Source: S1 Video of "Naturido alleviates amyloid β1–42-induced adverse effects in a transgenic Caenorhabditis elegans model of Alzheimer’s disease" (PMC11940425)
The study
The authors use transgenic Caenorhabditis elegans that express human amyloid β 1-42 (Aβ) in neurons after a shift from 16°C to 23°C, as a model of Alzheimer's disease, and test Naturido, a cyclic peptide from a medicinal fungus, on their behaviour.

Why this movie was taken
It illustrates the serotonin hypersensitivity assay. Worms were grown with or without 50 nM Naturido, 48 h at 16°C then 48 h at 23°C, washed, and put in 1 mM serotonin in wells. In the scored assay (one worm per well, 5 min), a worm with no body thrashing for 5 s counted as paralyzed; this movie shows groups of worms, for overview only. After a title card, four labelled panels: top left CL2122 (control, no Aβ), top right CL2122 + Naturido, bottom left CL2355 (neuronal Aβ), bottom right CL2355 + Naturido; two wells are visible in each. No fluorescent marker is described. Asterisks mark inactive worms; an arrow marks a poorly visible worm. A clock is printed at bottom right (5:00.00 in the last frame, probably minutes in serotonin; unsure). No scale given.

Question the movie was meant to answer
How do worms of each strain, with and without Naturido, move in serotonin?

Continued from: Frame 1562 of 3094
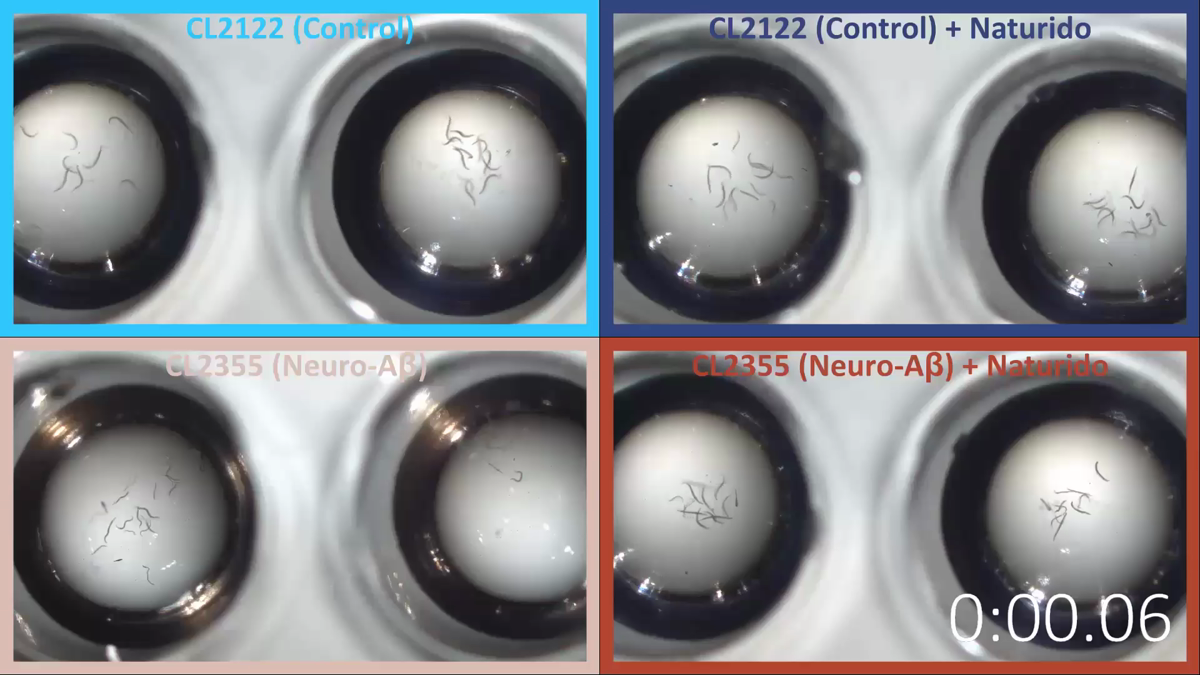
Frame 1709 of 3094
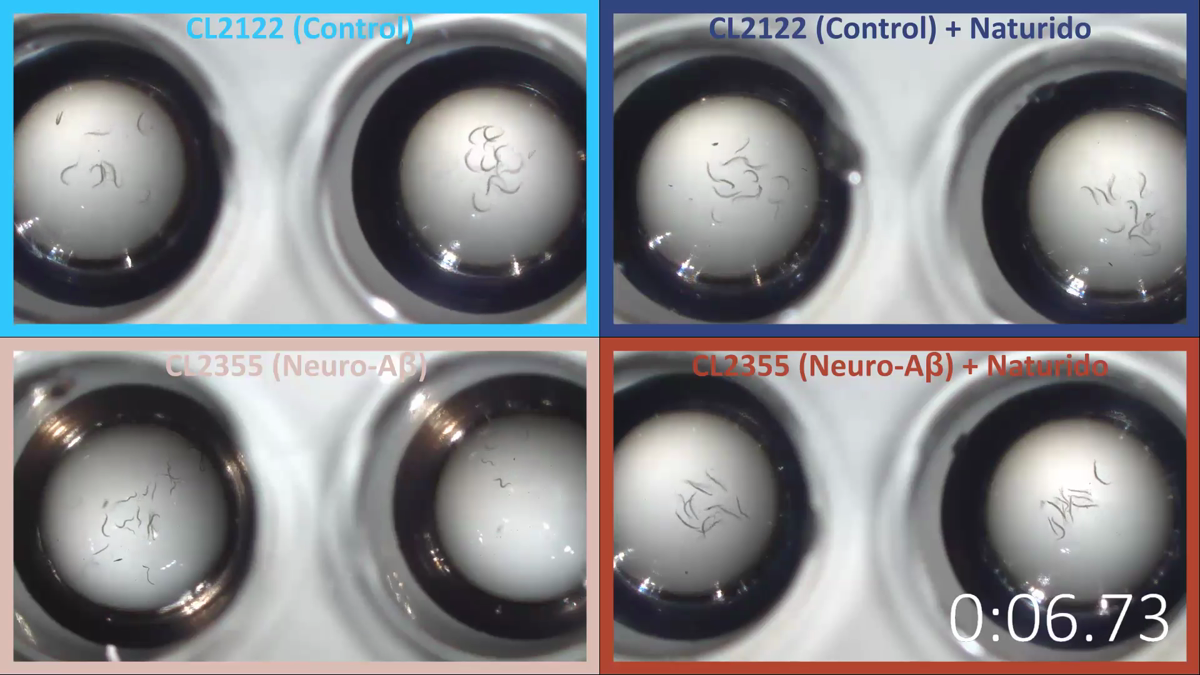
Serotonin's brake has not silenced the control motor circuits after nearly 7 s. CL2122 worms in both conditions keep reshaping their bodies; many untreated ones pass from mixed poses into deep C-bends, as expected when dorsal and ventral muscles along most of the body contract in turn. The untreated wells also shift in the field, so changes in shape are better evidence here than position.

Untreated Aβ worms look less vigorous. In the first well, several worms near the centre keep their places and wave-like shapes while a cluster beside them slowly rearranges. A thin kinked thread near the lower edge has not changed at all; it is as rigid as the dark rod beside it, so it may be a fibre or a dead worm and cannot count as a worm paused by serotonin. The obvious worm in the second well goes from a hook to a small S, so its muscles are not fully paused.

Naturido-treated Aβ worms reorient, but more slowly than controls: many stay straight or shallowly curved across successive moments, and one beside the second group keeps nearly the same shallow bend for about 6 s. They probably bend with smaller amplitude or lower frequency than controls, so Naturido's benefit remains uncertain in these groups.

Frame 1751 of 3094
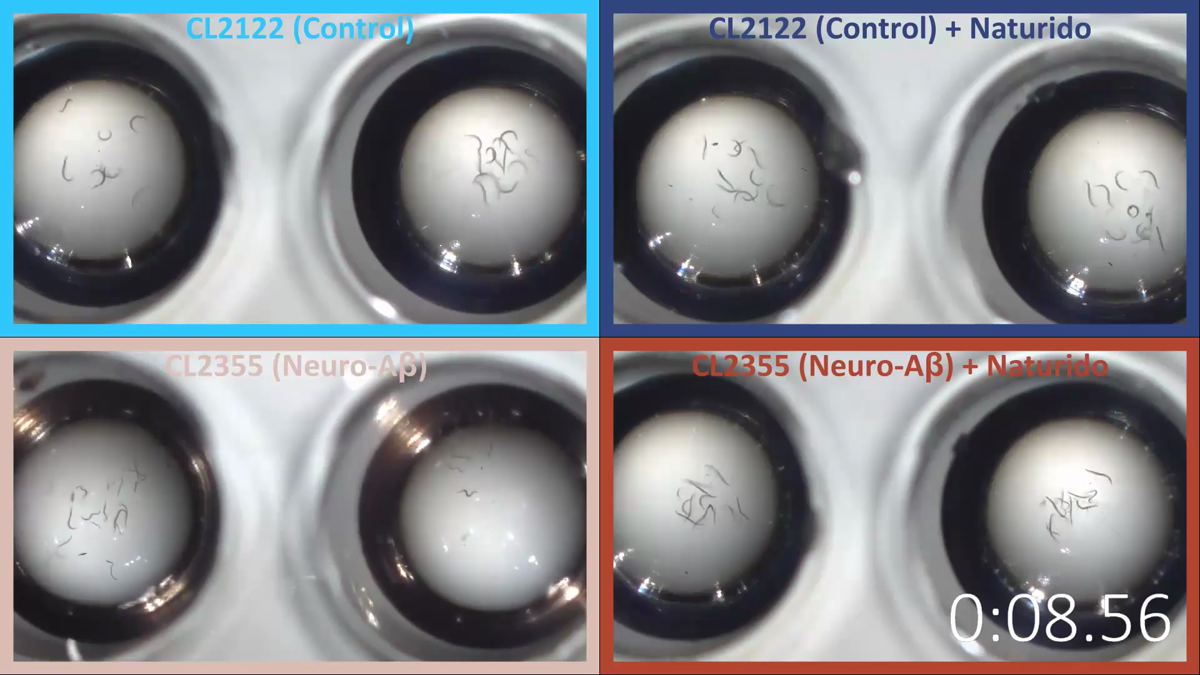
Untreated Aβ worms now separate more clearly from controls, because samples about a quarter to half a second apart come close to the pace of a thrash. CL2122 worms, with or without Naturido, rebuild their shapes at nearly every sample, passing among C-bends, hooks and tight curls, so excitation still swaps between dorsal and ventral muscles.

In the first CL2355 well, most worms keep their poses and spacing while the whole well shifts in view; that shared shift is not swimming. The second well's obvious worm ends the interval still in a small S. A central pair in the first well does open into a loop, so drive is weak rather than absent across the group. The kinked thread near the lower edge is carried with the well and does not bend, which again fits an inert object better than a paused worm.

Naturido-treated Aβ worms reorient and some curve clearly between straighter poses, so their circuits look more active than those of untreated Aβ worms but less brisk than those of controls. Overlapping bodies prevent thrash counts, and under 2 s cannot establish paralysis.

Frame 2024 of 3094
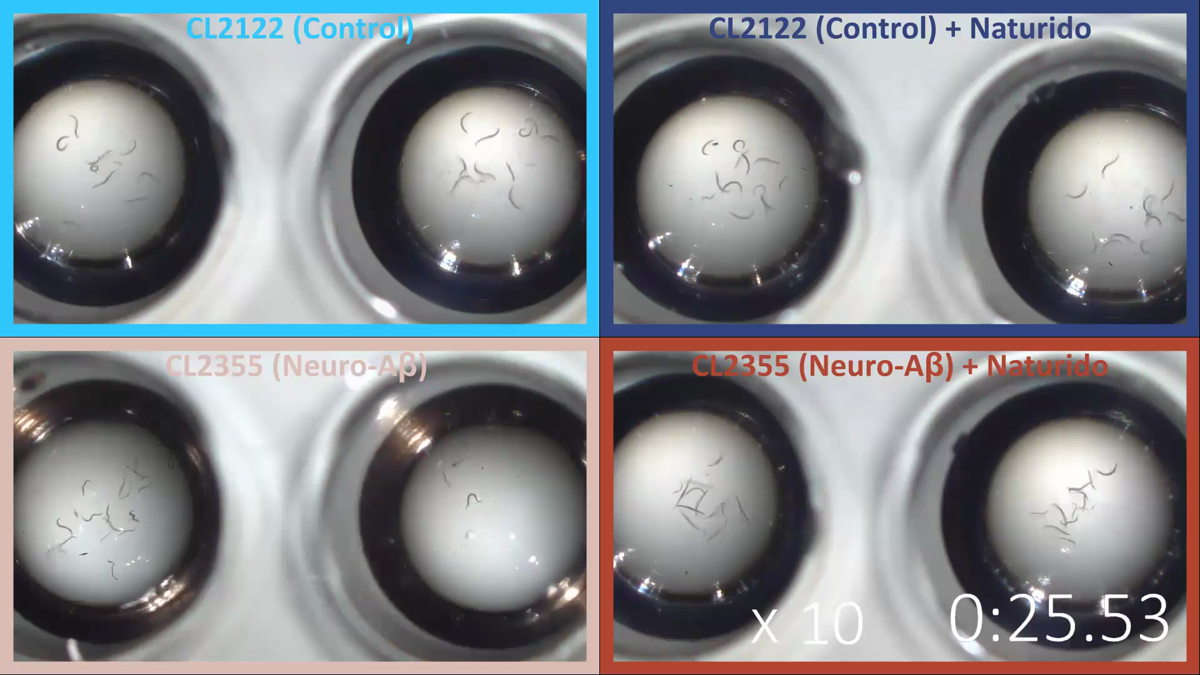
Control circuits now turn thrashing into travel. In the second well of both CL2122 conditions, worms that began bunched keep switching among C-bends, hooks and loops and have spread apart by 25 s, so dorsal and ventral drive still alternates strongly enough to push them through the liquid.

The groups differ in pace. Between 0:13 and 0:20, only 33-40% of the CL2122 worms' outlines still overlap themselves 0.27 s later, against about 60% in Naturido-treated Aβ worms and more than 90% in untreated Aβ worms. Treated circuits therefore look intermediate, clearly active but slower or shallower than controls.

Untreated Aβ worms are quiet without being uniformly silenced. A wave-shaped worm in the centre of the first well keeps its place and pose from about 0:08 to 0:25, so its circuit is probably paused, while neighbours rearrange. The second well's obvious worm opens from a small S into an arch and hook within a few seconds and then changes only slowly.

Naturido-treated Aβ worms stay mostly bunched, especially in the first well. Naturido may therefore preserve bending without fully restoring control-like propulsion, though crowding and contact could also hold them together. Tenfold playback has resumed, so thrash rates are again beyond reach.

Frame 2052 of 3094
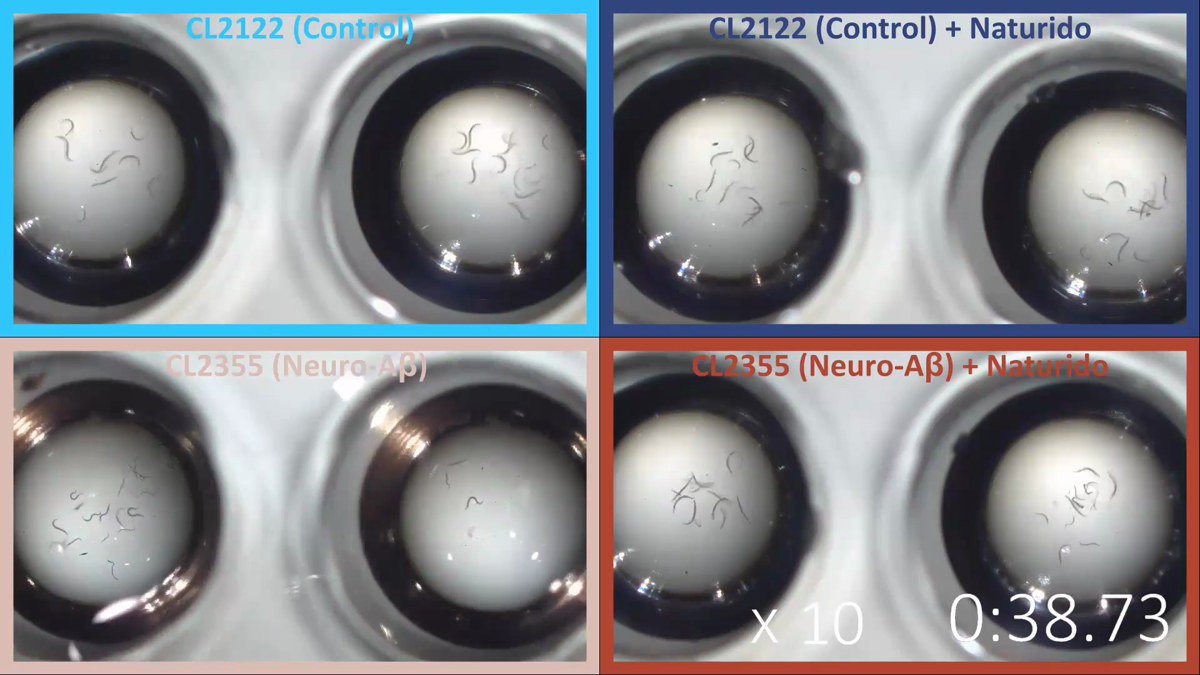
Serotonin's brake now divides genetically similar Aβ worms sharing one well, as expected if each circuit sits at a slightly different distance from its stopping threshold. In the first CL2355 well, a wave-shaped worm in the centre has kept nearly the same place and pose since about 0:08, roughly half a minute. Yet a worm beside it goes from a compact zigzag to nearly straight and then to a hook, and another curls up by 38.7 s, so their muscles still receive changing drive. The second well's obvious worm mostly keeps its hook, then opens into a small wave without leaving its spot.

Naturido-treated Aβ worms change shape more widely: straight, crossing bodies give way to clear C-bends, and one in the first well reaches the group's edge. Their bends are thus deeper than the mostly straight poses first suggested, though dispersal still trails the controls. CL2122 worms in both conditions keep reshaping at every sample. Naturido probably preserves alternation here, but thrash rates remain unresolved.

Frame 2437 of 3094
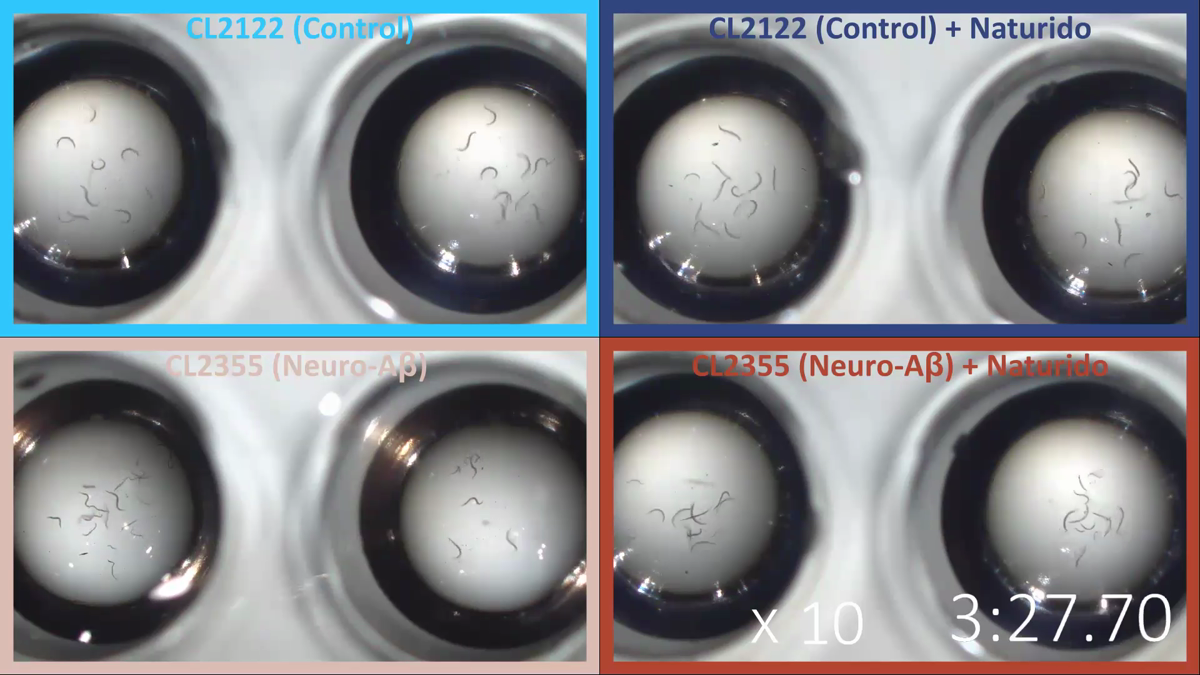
Serotonin's brake holds for minutes in some untreated Aβ worms without spreading to every circuit. In the second well, the obvious worm, which reshaped readily in the first seconds, settles into an arch and keeps nearly the same place and pose from about 0:36 to 3:27, only flattening slowly. Having moved before, it is a live worm whose alternating drive has lapsed. In the same well another worm swims out from the upper group at about 1:30 and sweeps across with clear C-bends, and by 3:27 two active worms lie lower down.

In the first well, two central worms lie side by side in shallow waves, little changed from about 1:26 to 2:58, while others rearrange. Such S-shapes and shallow waves, rather than the deep, whole-body C-bends of controls, suggest weak or slow dorsal-ventral switching.

CL2122 worms in both conditions keep changing shape and redistributing; the untreated first-well group bunches near 2:58 and is spread out again by 3:27. Naturido-treated Aβ worms also rebuild their bends and crossings, and some leave the group while most remain loosely together. Their activity is sustained, consistent with Naturido preserving motor drive, but slow sampling cannot show that thrash rate is rescued.

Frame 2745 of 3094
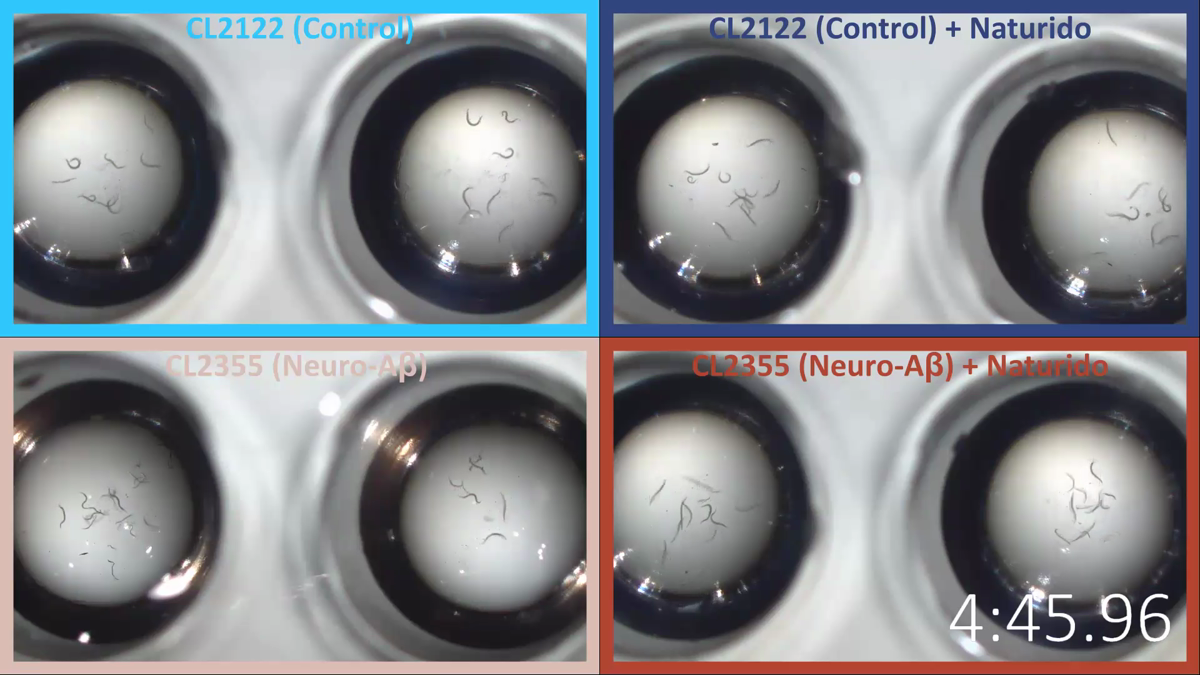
Nearly five minutes of serotonin still has not shut down swimming in most worms, so the brake seems to have settled into a difference between individuals rather than a steadily spreading paralysis. In the first untreated CL2355 well, a worm at the edge of the central group that earlier changed shape now keeps an S-pose from about 3:38 to 4:46. Its earlier movement shows it was alive, so this long hold points to loss of alternating drive. In the second well, the worm that had held its arch for minutes has shifted and re-bent by about 4:05, so even a long pause there could end, by its own drive or a neighbour's push.

Naturido-treated Aβ worms mostly keep bending. In their second well, the lower worms change from a crossing to a zigzag to a V over about 4.5 s, while an upper one changes less. The first-well group has loosened, but two worms at its centre lie crossed in nearly the same pose from about 4:34, for some 12 s. Naturido therefore does not keep every Aβ worm moving. CL2122 worms in both conditions still form loops and C-bends. Naturido probably sustains motor drive in most treated animals, but its effect on thrash rate remains unmeasured here.

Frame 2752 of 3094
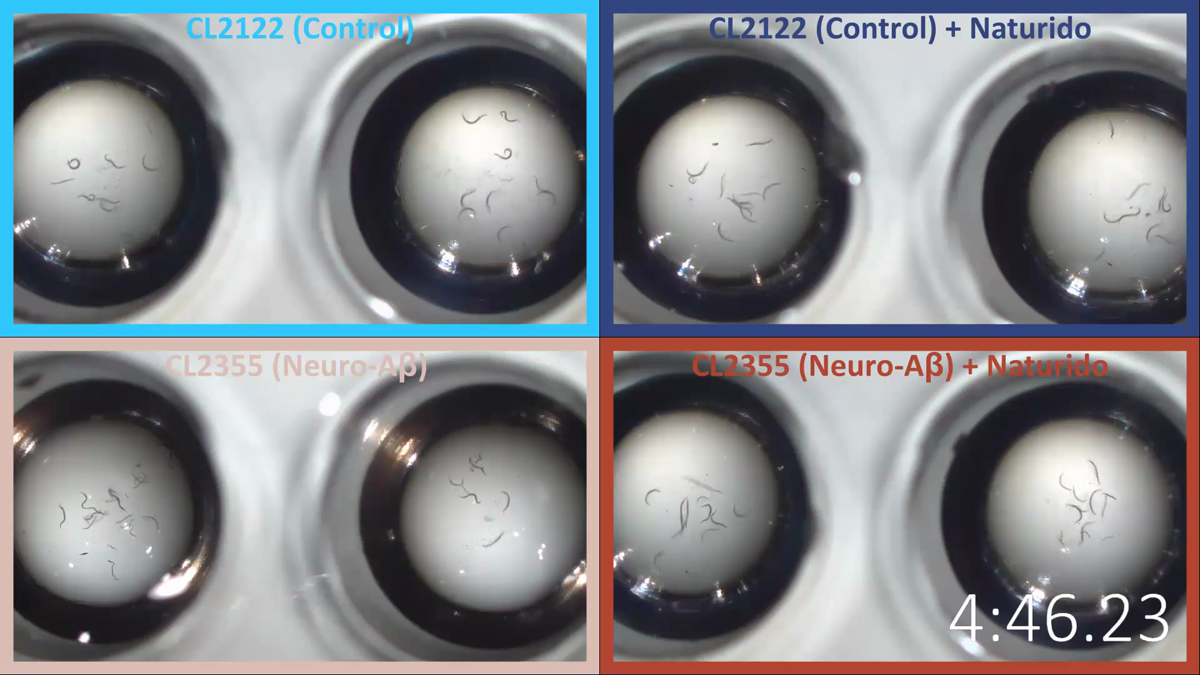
Most Naturido-treated Aβ worms still switch muscle drive quickly after nearly five minutes in serotonin. In only 0.27 s, about a quarter to half of a normal thrash cycle, the lower worms of their second well lose the V, and several above them move from waves or shallow bends into clear C-shapes. In the first well, one nearly straight worm becomes a C. Passive drift could hardly reshape so many bodies that fast, so dorsal and ventral motor neurons are probably still driving the muscles in turn. The crossed pair in the first well is the exception and does not change. CL2122 worms in both conditions also open or reverse bends.

Most untreated Aβ worms in the first well, including the S-shaped one beside the central group, barely change over the same interval. Yet the lower worm of the second well goes from an arch to roughly the opposite curve, so some untreated circuits can still switch rapidly. Aβ therefore seems to reduce how many worms thrash at all, while some that swim do so at a near-normal pace. One interval cannot give a frequency, and a slow worm could look still across it.

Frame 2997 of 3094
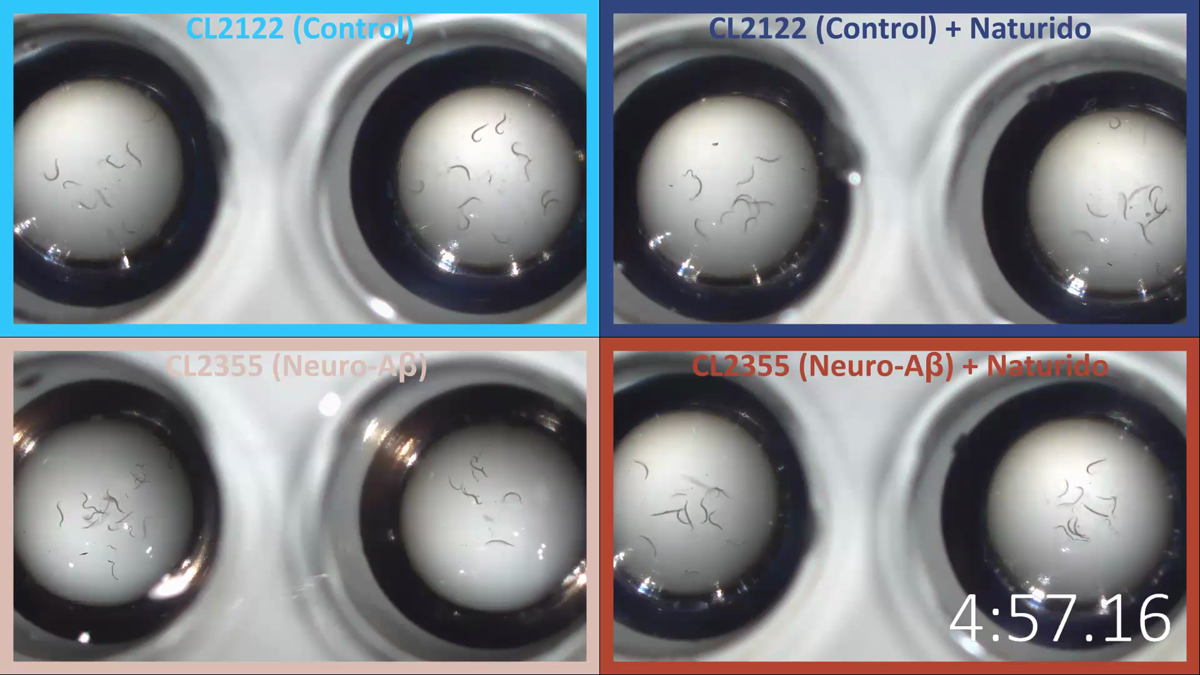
Serotonin's brake holds in the same untreated Aβ worms for nearly 11 s, about twice the assay's paralysis criterion, so the stillness I saw over 0.27 s was not just slow thrashing caught between bends. In the first CL2355 well, the S-shaped worm and its neighbours in the central group keep nearly the same poses, a worm off to one side changes its curve only very slowly, and a few others rearrange. In the second well, the upper worms barely change, yet the two below keep switching curvature. Active and quiet circuits thus share one drug bath, which favours differences in Aβ load, serotonin sensitivity or health between worms over uneven dosing.

Naturido-treated Aβ worms are also divided, though with fewer still. The crossed pair in their first well keeps its pose throughout, so these two meet the same stillness criterion. The others keep redirecting muscle drive: the uppermost one in the second well deepens from an arc to a hook, straightens by 4:55, then curves again, while those below regroup. CL2122 worms, treated or not, also reshape throughout. This fits Naturido preserving alternation in most animals rather than all.

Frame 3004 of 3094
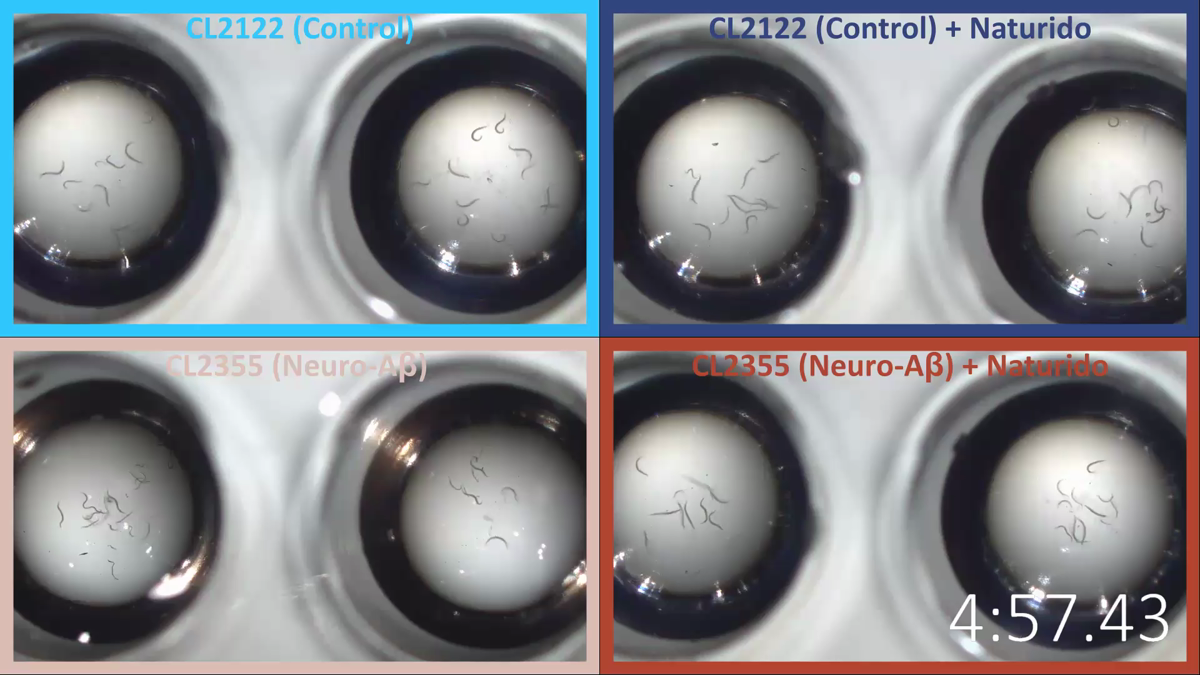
In Naturido-treated Aβ worms, the swimming circuit can still swap its drive from one side of the body to the other within 0.27 s. Low in their second well, two neighbours that bowed the same way now bow apart, so one has apparently reversed its bend. A shared current would have carried both together, and a reversal this fast is close to half of a normal thrash cycle. If I have matched the worms correctly, at least one treated Aβ worm can bend at near-normal speed, though one reversal does not show a sustained rate. The hook-shaped worm above them hardly changes, but it was bending seconds ago, so so short a hold is not paralysis. The crossed pair in the first treated well, still for over 20 s, is different.

Among untreated Aβ worms, the S-shaped one in the first well stays still, as do the upper worms of the second. The lowest worm there goes from nearly straight to arched, so activity remains split between individuals. CL2122 worms also reshape in both conditions, although some controls briefly hold a hook.

